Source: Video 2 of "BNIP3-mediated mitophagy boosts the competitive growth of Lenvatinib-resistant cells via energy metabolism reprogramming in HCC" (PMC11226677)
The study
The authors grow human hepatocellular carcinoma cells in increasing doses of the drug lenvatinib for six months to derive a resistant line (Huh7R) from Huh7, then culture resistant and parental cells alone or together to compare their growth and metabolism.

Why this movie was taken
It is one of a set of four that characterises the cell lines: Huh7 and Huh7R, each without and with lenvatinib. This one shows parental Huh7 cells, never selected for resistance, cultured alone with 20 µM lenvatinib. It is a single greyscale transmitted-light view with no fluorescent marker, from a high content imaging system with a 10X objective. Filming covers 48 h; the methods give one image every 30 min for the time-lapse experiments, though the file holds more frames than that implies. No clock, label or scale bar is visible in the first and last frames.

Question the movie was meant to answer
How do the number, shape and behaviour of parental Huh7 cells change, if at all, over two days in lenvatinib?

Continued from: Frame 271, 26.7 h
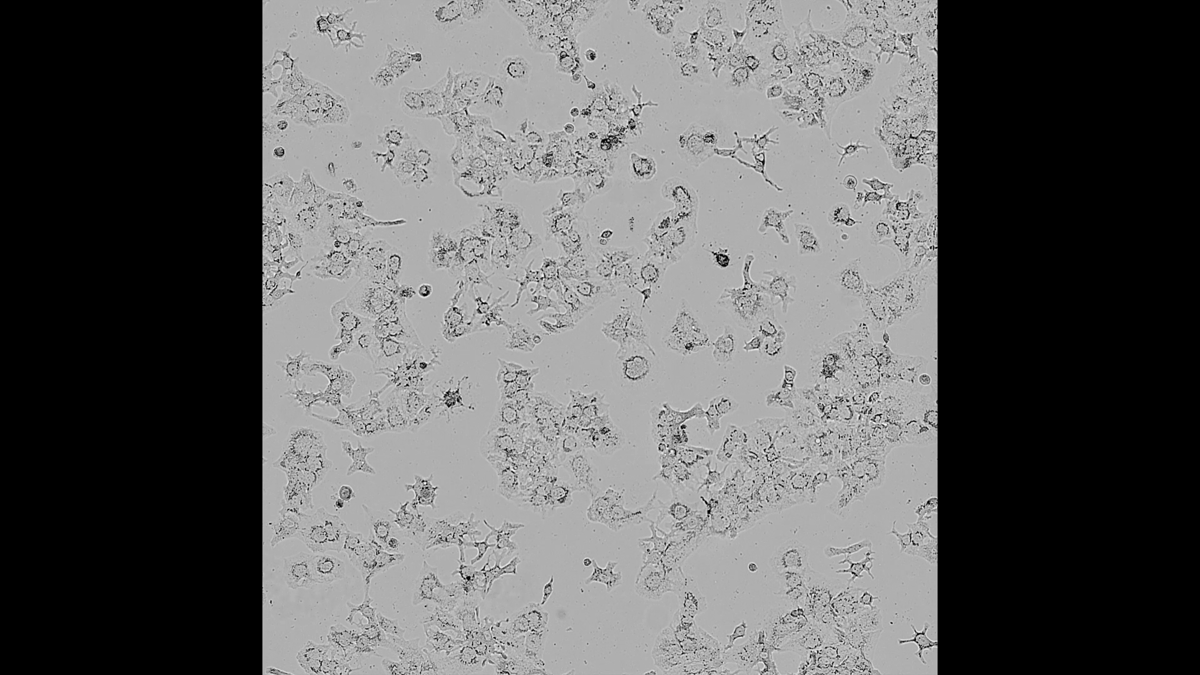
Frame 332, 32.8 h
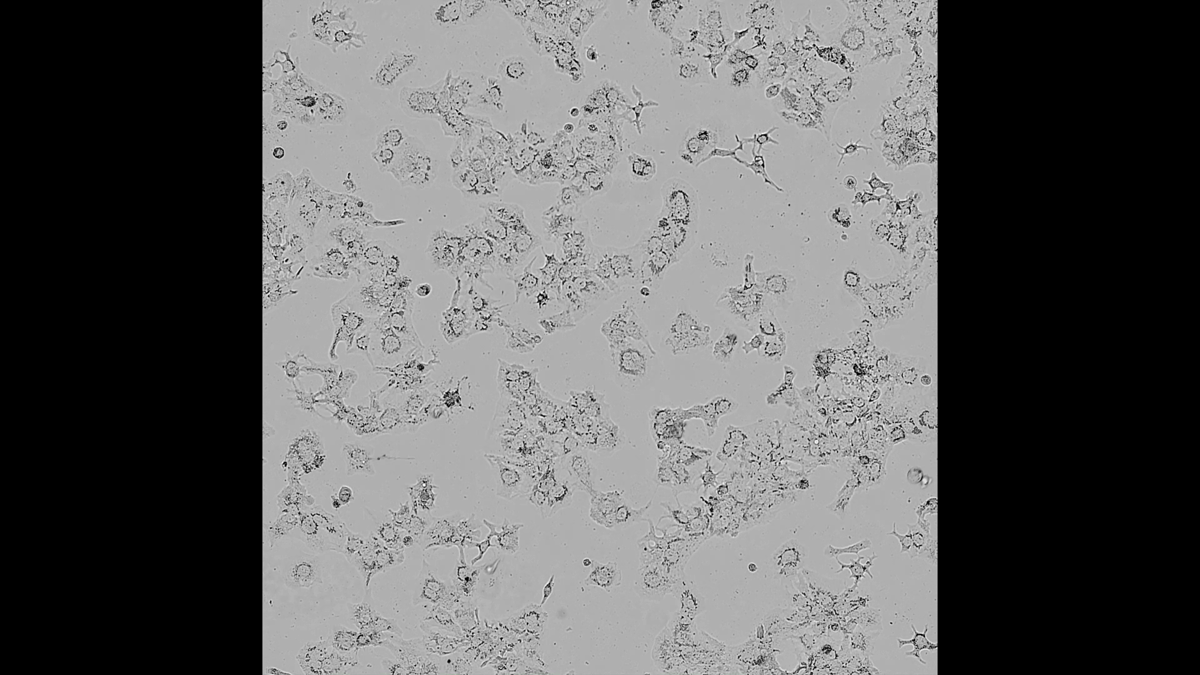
Loss of lone Huh7 cells and division within an island run side by side under lenvatinib, while most islands stay spread. In the upper-right island, a rounded cell at the edge of a hole becomes two adjoining bodies at 29.0 h that flatten by 29.5 h, most likely a completed mitosis.

Losses fall on isolated cells, so neighbour contacts may help cells hold on or survive. The dark collapsed cell right of centre stays compact until 31.5 h and is gone by 31.8-32.0 h, leaving a faint granular ring, probably membrane and adhesion remnants. That strengthens the case for death. The small lobed cell near the centre and an oval cell farther right vanish by 27.7 h; the oval cell's star-shaped neighbour shrinks to a small dark body at 31.5 h and then goes too. At lower left, one of two adjacent round cells darkens at about 28 h and is gone within roughly an hour, suggesting rapid contraction and release.

Star-shaped cells right of centre and at lower left flatten into broader forms, so protrusion persists. At upper right, an arched strip of cell rimming a hole contracts into a dark, elongated body by 30.5 h. Covered area slips from about 53% to 50%, so losses and contraction slightly outweigh replacement.

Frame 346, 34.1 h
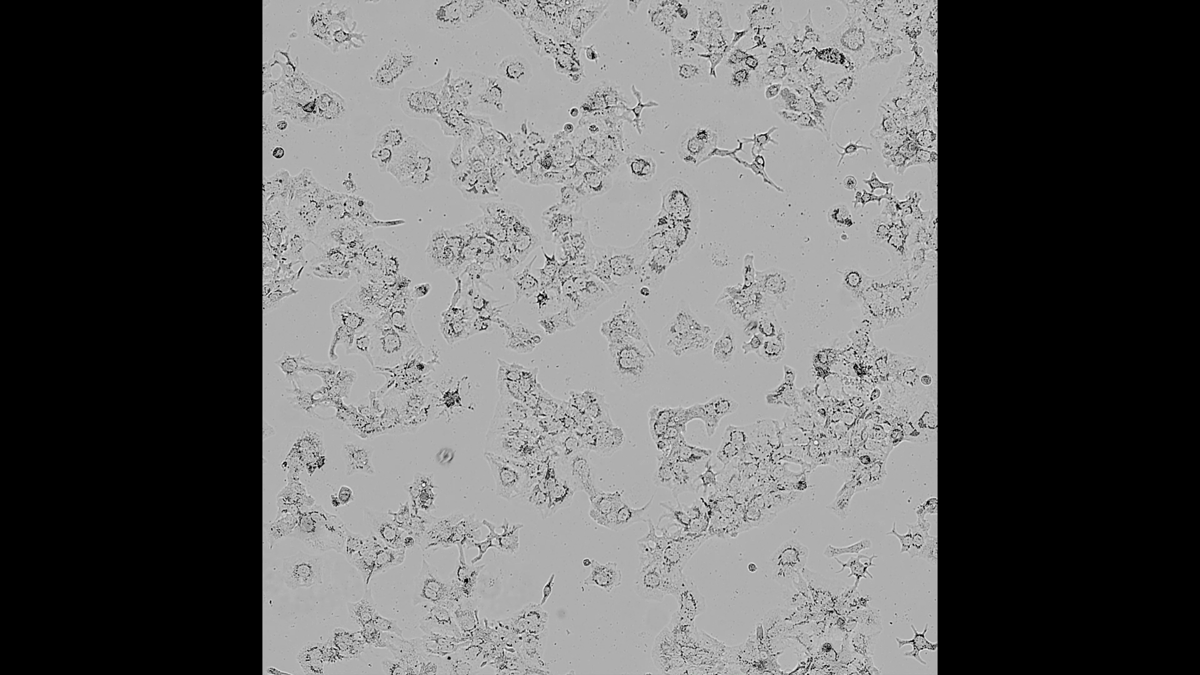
Most Huh7 islands keep their spread shapes and contacts under lenvatinib, while cells already released from the dish drift or roll over those still attached. A dark patch leaves the small oval cell right of centre by 33.3 h, appears on its star-shaped neighbour, then sits farther along by 33.9 h, so it is probably one loose dying cell or fragment. Another dark body leaves the C-shaped island without tearing the sheet, and blurred bodies come and go elsewhere. Brief darkening or rounding can therefore be a passenger on top, not a change in the cell beneath.

The same caution applies to a thin, beaded thread beside a lone cell at lower left: it is present in only one exposure, absent half an hour before and after, and the cell's polygonal outline hardly changes. It is more likely drifting debris than a process the cell grew and retracted. The isolated round cell at left centre turns pointed, perhaps respreading.

No division is traceable and no attached cell is clearly lost over these few exposures.

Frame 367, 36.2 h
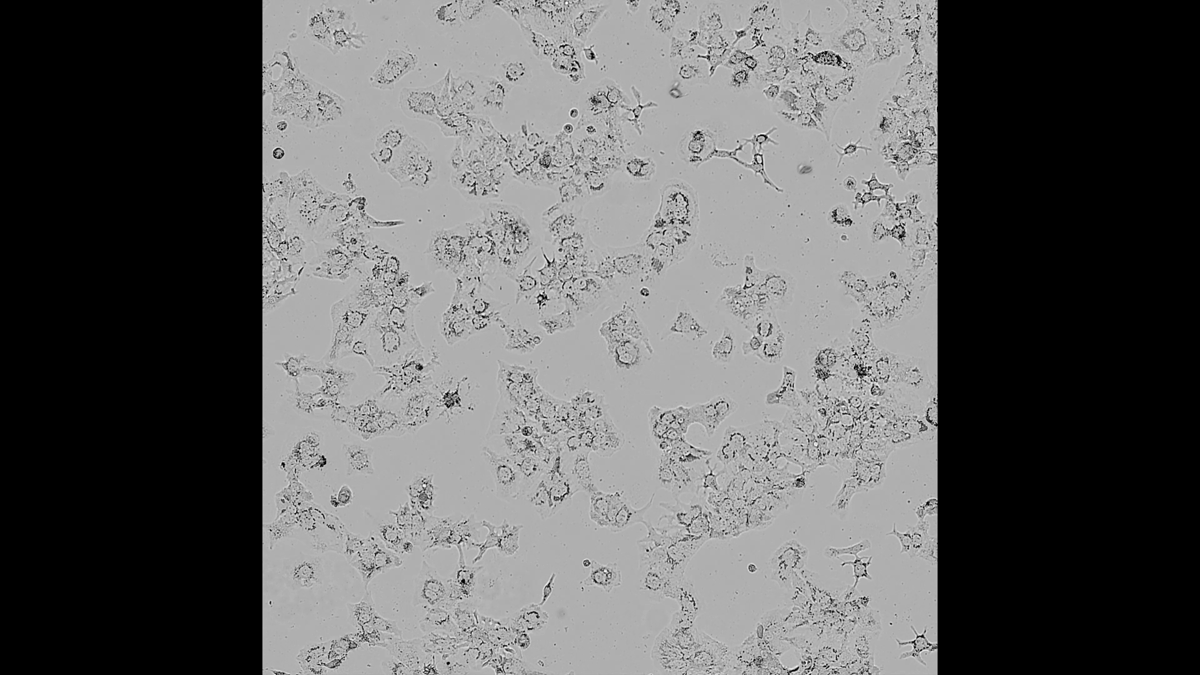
Loss and division of attached Huh7 cells occur within the same two hours under lenvatinib, and neighbour contact did not protect the cell that was lost. Right of centre, a broad, spread patch holds its outline until 34.4 h, then by 34.8 h draws into a small triangle with a dark, knobbly body at its lower edge. That body stays tethered through 35.8 h and is gone by 36.2 h, leaving the triangle behind. Fast contraction followed by slower release fits actomyosin pull with failing adhesion, probably a dying cell shed from a survivor. A fragment, or a loose cell that settled there, is also possible.

A round cell on the edge of the right-hand island takes the other course. It darkens and compacts at 34.4-34.8 h, two bodies lie side by side at 35.4 h, and by 35.9 h both have flattened against the sheet with separate nuclei. That is mitosis followed by cytokinesis and respreading, so the cell cycle still completes here.

Most islands hold their contacts while loose bodies come and go above them, so no net growth is evident.

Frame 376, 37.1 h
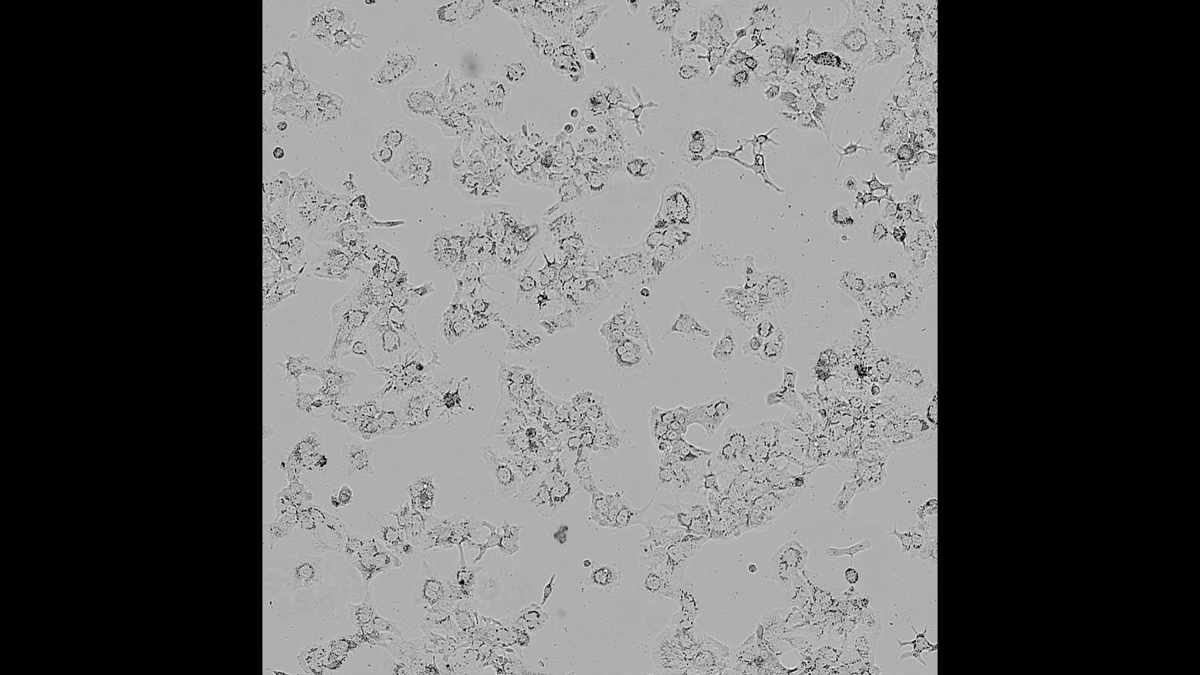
Contraction continues in a few Huh7 cells under lenvatinib while most islands keep their contacts. All the visible change falls between 36.6 and 36.8 h, so this is probably a single new exposure. At lower right, a lone star-shaped cell draws in its arms and becomes a smooth, compact sphere. Such rounding needs cortical actomyosin tension and loosened adhesions, which fits either mitotic entry or stress. Two daughters respreading would support division; blebbing or detachment would favour dying.

Remodelling also acts locally within sheets: a hole in the island at the bottom right narrows, as neighbours advance thin margins into it, while the broad, rounded edge of an island left of centre pulls into a darker, narrower margin. In the upper-right island, a dark round body appears, either a member rounding up or a loose cell settling on top.

A lobed clump now lies on formerly empty substrate below the central island, while blurred bodies elsewhere come and go, consistent with detached cells drifting and settling. That clump is not evidence of growth; no division is traceable.

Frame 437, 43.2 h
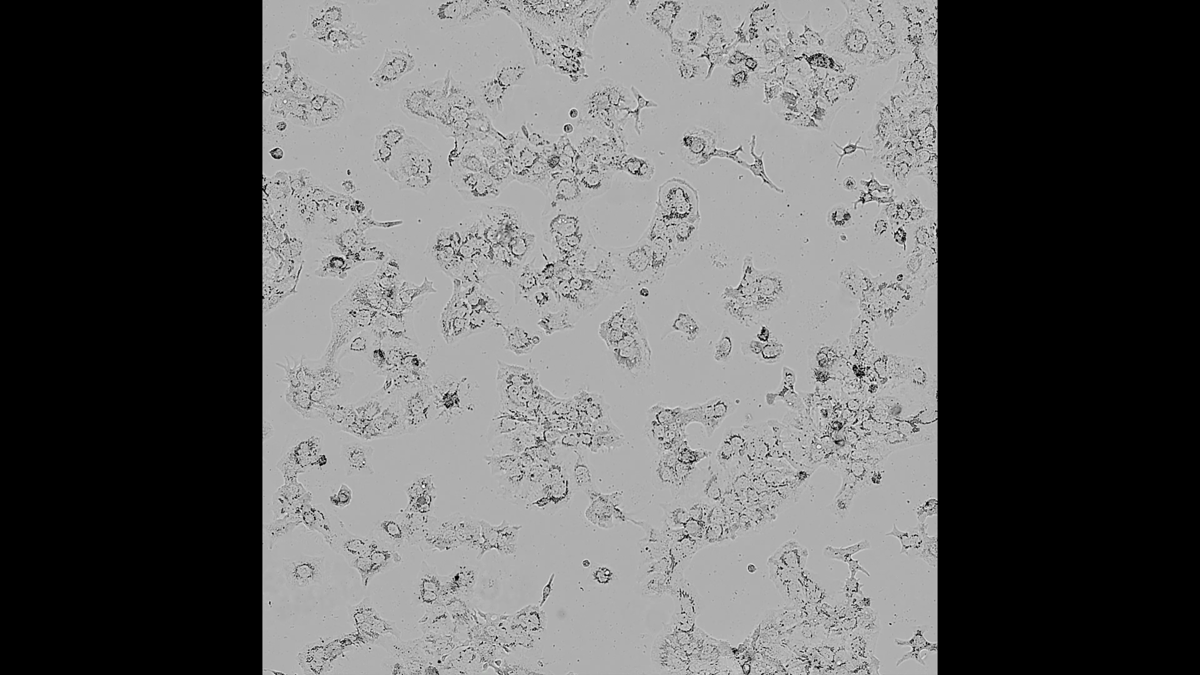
Some Huh7 cells again complete mitosis under lenvatinib, so growth is slowed, not fully arrested. The star-shaped cell at lower right that had rounded by 37.1 h becomes two stacked bodies at 38.1 h, which lengthen and respread in line below a spindle cell. At the lower-left edge of the central lower island, a spread cell rounds by 38.1 h, trailing a retraction tail, is clearly two round bodies by 38.4 h and has flattened into the sheet by about 40 h. Rounding, pairing and respreading within about two hours is what division should look like, and it matches the pairs seen earlier.

Other rounding ends differently. In the left island, a cell is round by 40.2 h, then shrinks and darkens to 43.2 h without visible daughters, suggesting stress or death. One cell of the triplet right of centre also condenses, and the lone polygonal cell below centre contracts late.

Left-island cells close their gap by about 41 h, so protrusion persists. Covered area stays near 50%, so divisions do not outpace losses and contraction.

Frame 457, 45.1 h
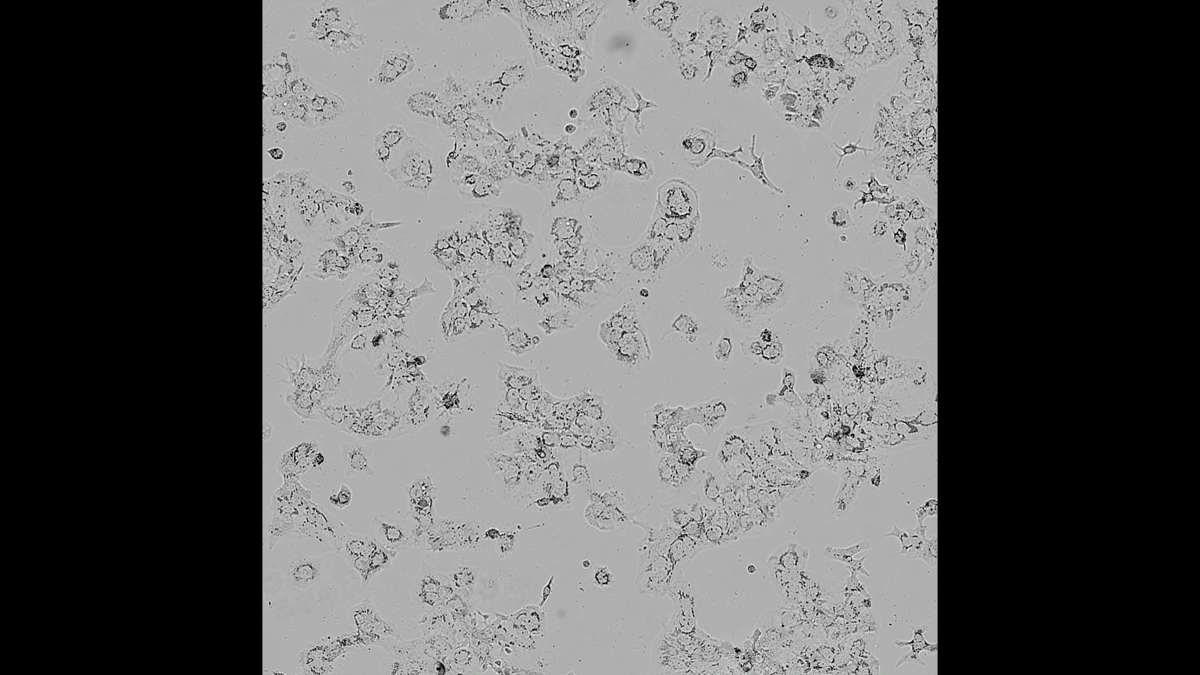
Local contraction and respreading still run side by side in the Huh7 cells under lenvatinib, while most islands keep their contacts. At the free end of the elongated island in the lower left, spread margins draw into a compact body between 43.8 and 44.1 h. By 45.1 h a dark, round body sits beside a small spread cell, and a long thread reaches over empty substrate. The thread is probably a retraction fibre still anchored by a surviving adhesion. Division or stress could explain the two bodies.

In the left island, two compact cells part ways. The one that had shrunk and darkened by 43.2 h stays dark, small and in place through 45.1 h, which favours death over mitosis, since a mitotic cell should have divided and flattened by then. A second cell, nearer the upper margin, is dark and round at 43-44 h but fades into the sheet by 44.8 h, so it was viable; it may have been finishing mitosis, though two daughters cannot be resolved. The condensed member of the triplet right of centre stays dark but attached.

Loose bodies still come and go, one settling on bare substrate only around 43.8 h. No net growth or widespread loss is evident.

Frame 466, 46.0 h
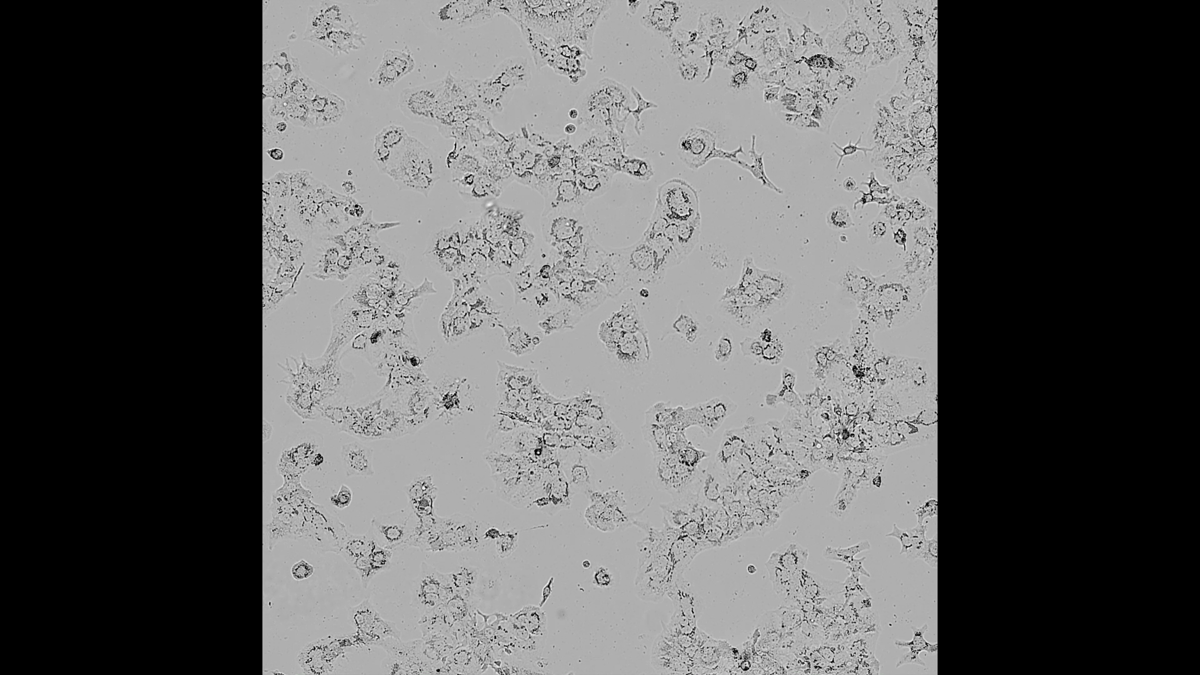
Contraction continues in individual Huh7 cells under lenvatinib while most islands keep their outlines and contacts. The visible change falls between 45.5 and 45.7 h, so this is probably one new exposure and cannot give rates.

The clearest event is at lower left, where a lone, thinly spread cell draws in its broad margin and becomes a compact, dark-rimmed round cell. That requires cortical actomyosin tension and loosened adhesions, which fits mitotic entry or stress; two respreading daughters would settle it. A cell in the small group just above it also looks rounder, and small bodies in the left and lower central islands become darker and more compact, though loose cells lying on top could look similar.

The condensed triplet member and the long retraction fibre at lower left both persist, so neither has released. Several blurred bodies vanish, including one over the right-hand island whose sheet stays intact, consistent with drifting detached cells. No division or loss of a clearly attached cell is traceable.

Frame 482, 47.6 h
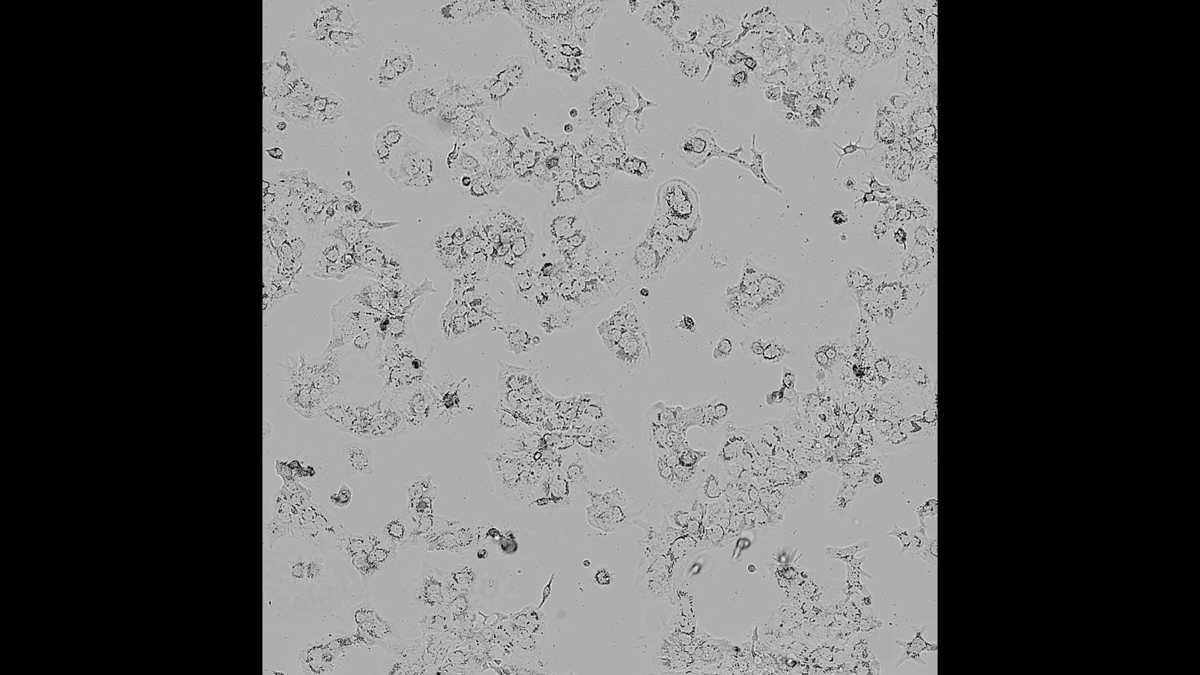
Another Huh7 cell divides under lenvatinib, late in the movie, so the cell cycle is still not fully blocked. The lone lower-left cell that had rounded by 46.0 h stays compact through 47.3 h, then by 47.6 h two smaller, flattened cells occupy its place. About two hours of rounding followed by paired respreading fits mitosis and cytokinesis far better than stress, and it matches the timing of the first divisions on the first day.

Losses run alongside. The condensed member of the triplet right of centre is gone by 46.8 h, leaving two flat neighbours, so it most likely died and detached. A spread lone cell near it collapses by 46.8 h into a small, dark, spiny body that does not respread. The upper end of the far lower-left island contracts abruptly by 47.6 h, and the top of the lower-right island draws in, leaving radial retraction fibres. The long fibre at lower left has also released. The dark, shrunken cell in the left island is still there, neither respread nor released.

Most islands keep their contacts. Division and attrition coexist, and covered area stays close to half of the dish, so net growth is at most slight.

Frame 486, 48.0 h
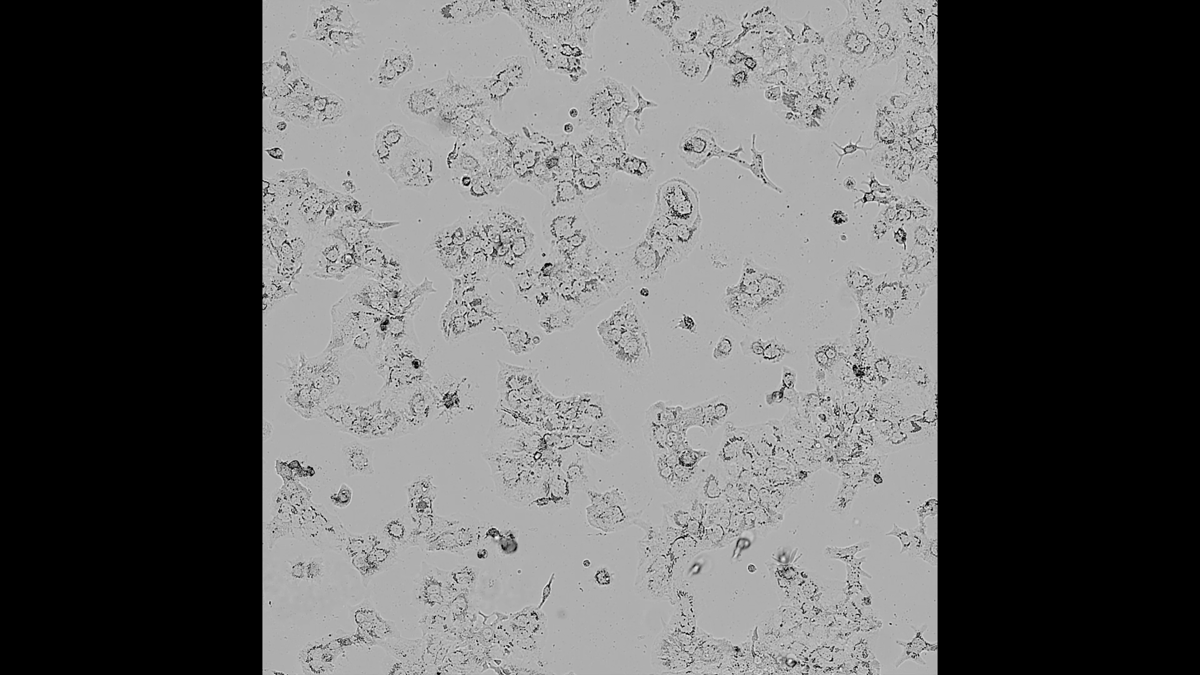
The Huh7 cells show no visible change in this last interval: the two probable daughters at lower left stay flat, the collapsed spiny cell right of centre stays attached, and the contracted lower-right island keeps its radial fibres. Even the blurred, loosely held bodies stay exactly in place, so these frames are probably repeats of one exposure and do not show that the cells have stopped moving.

The movie therefore ends with a living, mostly adherent population under lenvatinib. Its islands hold their contacts and cover about half of the dish, as they did at the start, whereas untreated Huh7 filmed alongside rise from about 45% to nearly 90%. Cells contracted and respread reversibly, some single cells collapsed and detached, and divisions occurred from the first hours to the last but did not enlarge the colony. That pattern fits suppressed expansion with gradual attrition, perhaps through reduced FGFR4-ERK signalling; in other work 1 µM lenvatinib was enough to lower FGFR4 signalling in liver cancer cells (PMC7935880). Neither signalling nor cell number was measured here, and each condition is one field.

